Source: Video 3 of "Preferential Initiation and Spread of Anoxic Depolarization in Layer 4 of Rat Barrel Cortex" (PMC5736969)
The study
The authors superfuse live 400 µm thalamocortical slices from 16–23-day-old Wistar rats with solution lacking oxygen and glucose (OGD, mimicking ischemia). They use electrodes and light-transmittance imaging to study how anoxic depolarization (AD, a collective loss of neuronal polarization) arises and moves across the cortical layers.

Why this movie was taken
It is one of four example slices used to compare AD patterns between slices under OGD. No dye is used: the slice is transilluminated at 775 nm. Left panel (OIS): optical intrinsic signal, the change in transmitted light relative to baseline; brighter should mean more light transmitted. Right panel (AD Front): first derivative of the OIS, in false colour; warm colours presumably mean a faster increase (no colour bar). Labels between the panels mark layers L2/3, L4 and L5/6. The printed clock runs 0–70 s, about 1 s per frame (5× playback); its zero is not stated to be OGD onset. No scale bar.

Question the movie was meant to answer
Where in the imaged field does the optical change appear, and how does it move relative to the cortical layers?

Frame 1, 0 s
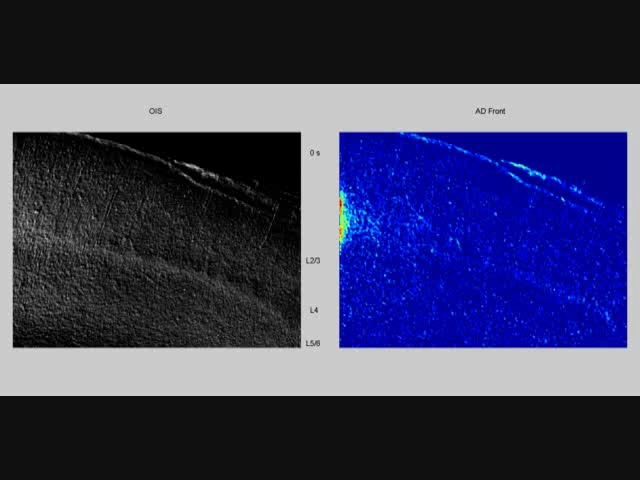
This is a living slab of rat barrel cortex, running from the pia through L2/3 and L4 into L5/6. Its neurons and glia hold steep ion gradients with the Na⁺/K⁺-ATPase, and astrocytes clear the K⁺ and glutamate that activity releases. OGD removes the oxygen and glucose that make ATP. In other work, failing pumps let extracellular K⁺ rise until a patch of cells depolarizes almost completely; Na⁺, Cl⁻ and water then enter, and K⁺ and glutamate spilling onto neighbours recruit them in turn. Swollen cells scatter less light, so transmittance rises. The experiment asks which layers this collapse reaches, and in what order.

Most of the imaged cortex has not yet made that transition: the derivative is near baseline across the layers, although this does not show that its metabolism is normal. At the lateral edge of the field, however, cells in L4 are already changing fast, with weaker, scattered change extending sideways from them. The printed labels put L4 just above the pale band, which probably marks its lower border with L5; in rat barrel cortex L4 fills roughly the last third of the depth down to that border (PMC5645532). AD is under way there. Because the focus is cut off by the field edge, it could be a site of ignition or a wave arriving from neighbouring cortex. The patchy signal along the pia probably reflects edge movement.

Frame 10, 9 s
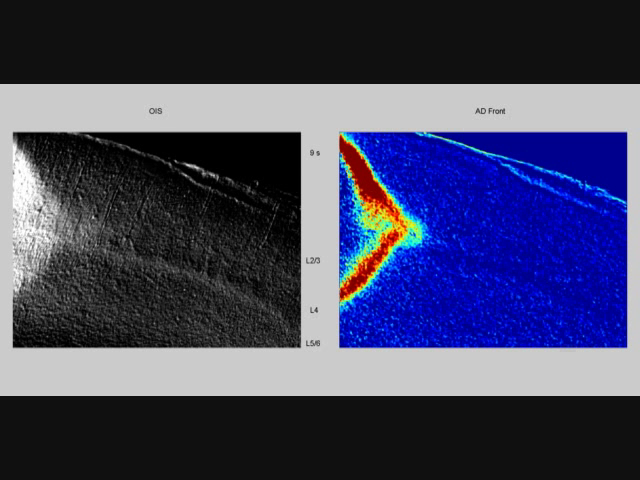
AD is now a travelling wave, and it moves fastest along L4. Cells there lead as the point of a V pushing away from the field edge, while trailing limbs climb through L2/3 almost to the pia and descend past the pale band into L5/6. A uniform sheet would give a rounded front, so L4 is probably recruited more easily, perhaps because its dense cells and synapses release more K⁺ and glutamate or its pumps fail sooner. Over the first seconds the recruited patch was about four times as tall along the edge as it was wide, which suits a wave arriving from just outside better than ignition at the edge, but does not prove it.

Behind the front, transmittance stays high while its derivative falls, as expected if cells swell quickly and then remain swollen. L2/3 brightens most strongly. Ahead of the main wave, a weak, diffuse rise runs along L4, reaching cells there several seconds before the steep change, so leading in time does not mean the largest optical change. The pial signal comes and goes, which fits movement rather than spreading AD.

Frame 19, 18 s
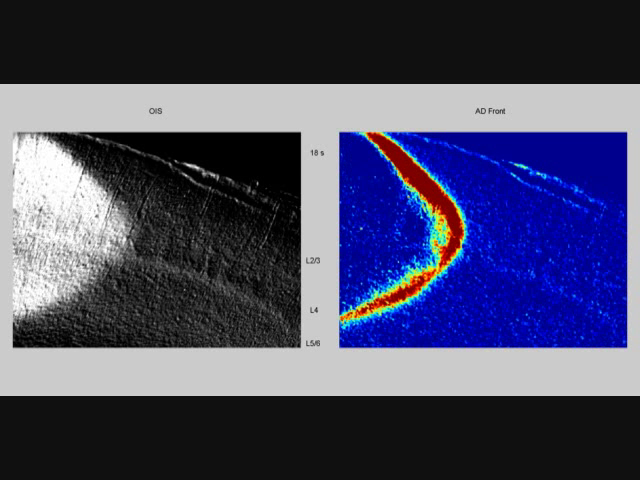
AD keeps recruiting cortex sideways, with L4 still ahead. The V has rounded into a bow because the steep wave in L4 has largely closed on the weak rise that ran before it. The bow's nose lies above the pale band, still within L4 toward its border with L2/3. Measured along the tilted layers, L2/3 advanced about as far as L4 in these nine seconds, so it holds its place a few seconds behind rather than catching up. The upper limb now comes close to the pia. The deep limb has descended more slowly at the field edge, well into L5/6, with a thinner and more ragged derivative.

The two-step rise in L4 has more than one reading. Modest early swelling may be followed by full depolarization as rising K⁺ and glutamate from neighbouring cells add to local release. Transmittance behind the front stays high in most layers, so these cells show no clear optical recovery. Slower deep spread may reflect better K⁺ clearance or less excitable tissue, which optics cannot separate.

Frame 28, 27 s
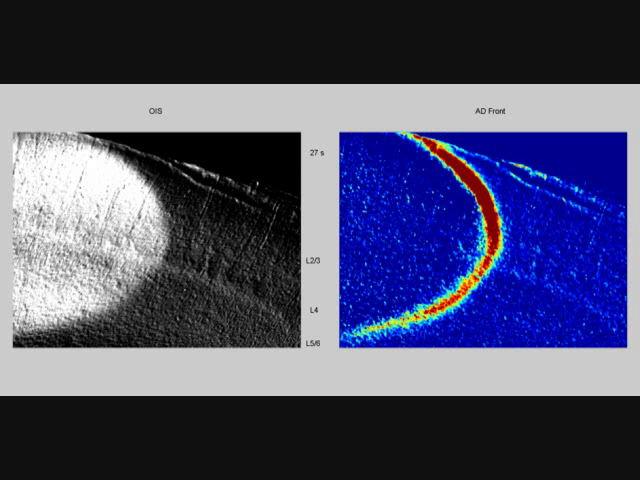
AD keeps recruiting new cortex, though more slowly than in the first eighteen seconds, and the layers are now more synchronized. The kink has filled in, turning the bow into a smooth arc. L4 still leads when advance is measured along the tilted layers, but L2/3 has halved its distance behind it. Ions and transmitter diffusing from already depolarized neighbours would probably smooth the front this way, helping lagging cells over threshold.

The deep limb keeps descending at the field edge, but only about half as fast as the tip advances, and its derivative has become faint and patchy. Cells there are changing optically more slowly or less, so recruitment is weakening locally with depth, although it has not stopped.

A faint fringe persists just ahead of the steep wave in L4, so the early weak rise there has not disappeared. Behind the wave, the first-recruited L4 near the field edge has begun to dim slightly while L2/3 has not; in other work beading dendrites scatter light again after AD (PMC4011844), so dimming would not by itself indicate recovery.

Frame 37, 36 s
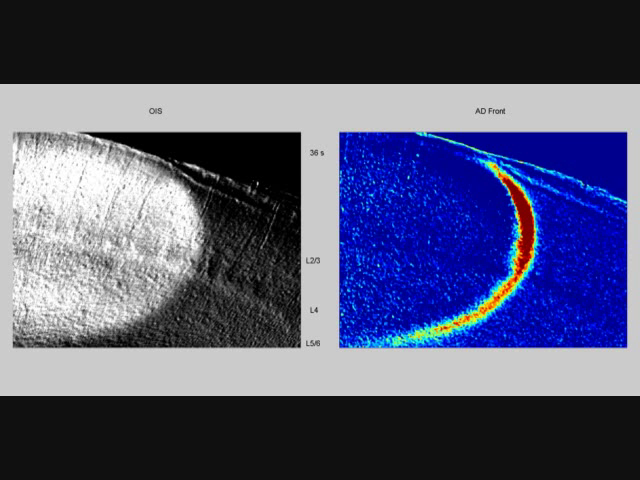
AD continues to take in fresh cortex at a similar pace, and L4 still leads when advance is measured along the tilted layers, with lower L2/3 now almost level with it. The steepest change is now confined mainly to L2/3, so the layer that goes first is not the one that changes most. The limb approaching the pia has thinned, perhaps because layer 1 has few cell bodies, though the sloping edge could also weaken the signal. In L4 the front keeps advancing with a weaker, broader derivative. At the field edge the deep limb creeps down to the bottom of the imaged area, where it is faint and patchy, so this movie cannot show whether AD stops below.

Behind the front near the entry edge, transmittance is falling modestly in L4 and more clearly just under the pia. Most of L2/3 there stays near its maximum, though part of it is at the display ceiling, which could hide a small fall. Dendritic beading or other structural change probably restores some scattering; partial reversal of swelling is an alternative. Neither shows repolarization.

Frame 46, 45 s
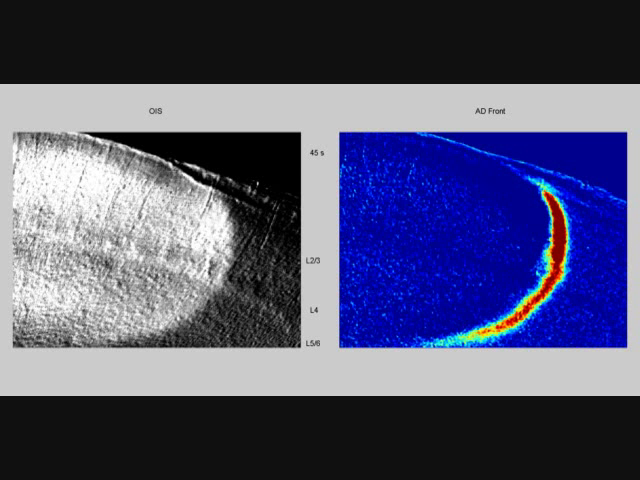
AD is still crossing fresh cortex at a steady pace with L4 in the lead and lower L2/3 close beside it, but the deeper tissue is now responding more sharply. The steep derivative no longer stays mainly in L2/3: it continues through the pale band and along the deep limb, fading only near the bottom of the field. The faint deep response near the entry edge was therefore partly local. Cells along this stretch may be closer to threshold after longer OGD, or better synchronized by depolarized neighbours above, which optics cannot separate.

Behind the front, the optical response now looks two-phase. Newly recruited L2/3 forms a bright crescent, while tissue passed some seconds earlier has dimmed, most clearly just under the pia and also in and just below L4. Because the dimming follows the wave, it probably belongs to the AD sequence, with fast swelling and then beading that restores scattering. It does not show recovery.

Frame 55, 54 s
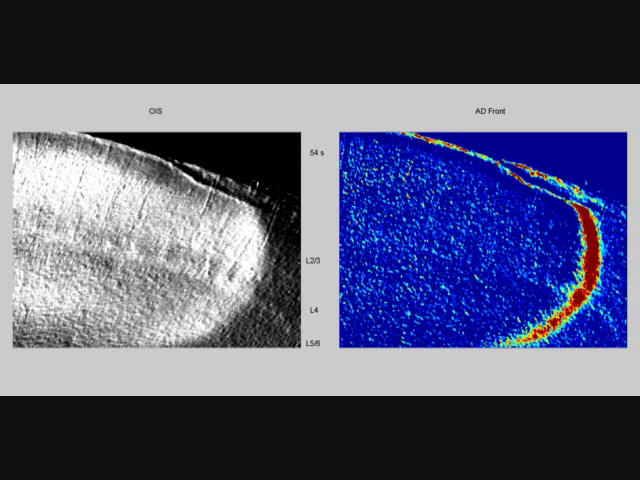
AD keeps recruiting fresh cortex, and the front has settled into a fixed shape that travels sideways. Measured along the tilted layers, L2/3, L4 and the imaged L5/6 all advanced by about the same distance in these nine seconds, so no layer is gaining. L4 passes a given column first, L2/3 follows within two or three seconds, upper L5/6 about five seconds behind and deeper L5/6 about ten. The derivative stays strong to near the bottom of the field, so deep cortex looks delayed rather than spared. A constant delay is what would be expected if depolarized L4 keeps spilling K⁺ and glutamate onto the layers above and below, each of which then takes its own time to reach threshold; equal lateral speeds from an uneven start would look the same.

The bright crescent of swollen L2/3 tissue has moved with the front, and dimming has followed it under the pia, supporting a local swelling-then-scattering sequence. The speckle across the field and along the pia flickers on and off, so it probably reflects small movements or noise, not a second wave.

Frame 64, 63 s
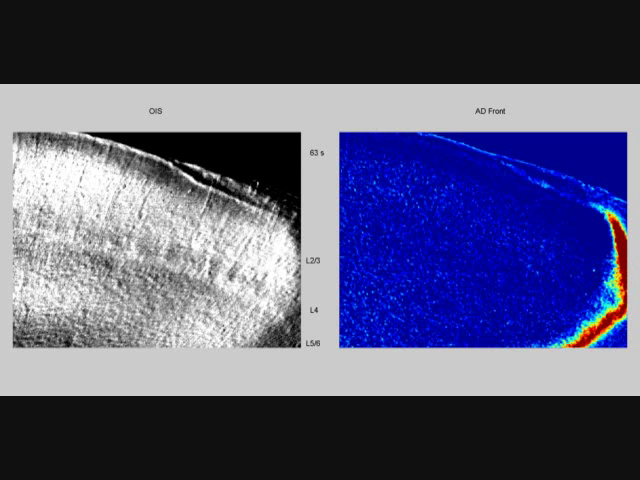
AD is now taking in the last L2/3 and L4 of the imaged width: its swelling front has reached the far field edge in lower L2/3 and upper L4. The tilt of the layers against that edge helps decide which part touches it first, so this does not mean that L2/3 has overtaken L4. The last unrecruited tissue is mainly a wedge of lower L4 and L5/6 in the far deep corner, plus a thin strip of upper L2/3 near the pia. The deep cells are still being taken in by a sharp oblique front, confirming that depth here means delay rather than sparing. Measured along the tilted layers, the deep limb kept pace with the tip, as before.

Behind the front around the L2/3–L4 border, a weak derivative lingers, suggesting slower swelling after the initial jump, perhaps as ions and water keep entering. Dimming has followed the wave farther under the pia and continues slowly in L4 and in the deepest tissue near the entry edge. That supports later structural scattering, but neither process is measured directly, and nothing shows repolarization.

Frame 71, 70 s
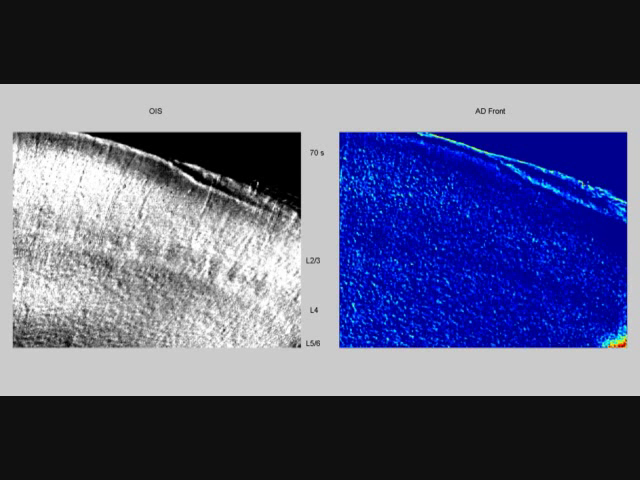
AD has now swept almost the whole imaged cortex, and the last cells still swelling rapidly lie in a small patch of the far deep corner, at the L5/6 level. At the far edge the front cleared lower L2/3 and then L4, and the upper limb near the pia finished only a few seconds before the end.

The weak derivative behind the front has faded within seconds, so the slower swelling was at most a brief tail. Most L2/3 stays more transparent than at baseline. Dimming is strongest under the pia and milder in L4 and L5 near the entry edge, where L4 has lost about a fifth of its rise. That fits lasting swelling partly offset by structural scattering, and no second wave appears.

In this slice, then, AD enters view in L4 and travels sideways along it, with L2/3 close behind and L5/6 following later. Whether it ignited near this edge or farther away, and how far it descends below the field, remains unknown.

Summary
Brain tissue stays polarized because ATP-driven pumps hold its ion gradients. When OGD stops ATP supply, a patch of cells depolarizes. In other work, the K⁺ and glutamate it releases recruit neighbours, while ion and water entry swells cells and raises light transmittance. Only that optical change is seen here.

At 0 s, cells in L4, just above the pale band that probably marks its lower border, were already changing at the field edge. By 9 s the wave was a V pointing along L4, with a weak rise running ahead of it; by 18 s it was a bow, with one limb close to the pia and the other descending into L5/6. From 27 to 36 s L2/3 drew closer to L4 and the front smoothed into an arc with a faint deep limb; by 45–54 s that limb was sharper and the front kept a fixed shape. It reached the far edge from about 61–63 s, and at 70 s only a deep corner was still swelling fast. Behind the front most tissue stayed more transparent, although some dimmed. Nothing showed repolarization.

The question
The movie answers this largely. The optical change appears at the L4 level at one field edge (0 s), then travels laterally across the whole imaged width. Measured along the tilted layers, L4 leads throughout; L2/3 trails by about 4–6 s early and 2–3 s later (9, 27 and 54 s), upper L5/6 by about 4–6 s and deeper L5/6 by about 10 s. L2/3 nevertheless shows the largest and steepest change. The last response is in the far deep corner (70 s), so imaged deep cortex was delayed, not spared. In three companion slices of the study, the first change also lies near the L4 level.

Because the focus is cut off by the edge, the frames cannot settle whether AD ignited there; the tall, narrow shape of the first patch favours a wave arriving from just outside. They also cannot show how far AD descends. Layer borders are approximate, and this is one slice.

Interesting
1. The tip covered about 1.7 times as much distance in 0–18 s as in each later 18 s, so the steady pace belongs only to the later part. The weak rise ahead of the wave in L4 was longest in the early part. Early tissue may be more excitable, or an oblique arrival may have inflated apparent speed. The slowing is fairly certain, its cause not. Wider-field imaging with K⁺ electrodes along L4 would test this.

2. The deep limb was faint at 36 s but steep by 54 s, farther along, while its delay behind L4 stayed constant. L4 may keep driving it. A companion slice cut below L4 supports this: the front above the cut moved on while the isolated deep front weakened and fell far behind. Confidence is moderate. Paired L4 and L5 recordings across such a cut would test it.

3. Dimming followed the wave, strongest under the pia, where layer 1 is rich in dendrites, and milder in L4. Beading scatters light after AD in other slices (PMC4011844); shrinkage or slice movement could also contribute. The dimming is clear, beading is a guess. Two-photon imaging of labelled dendrites alongside OIS would test it.

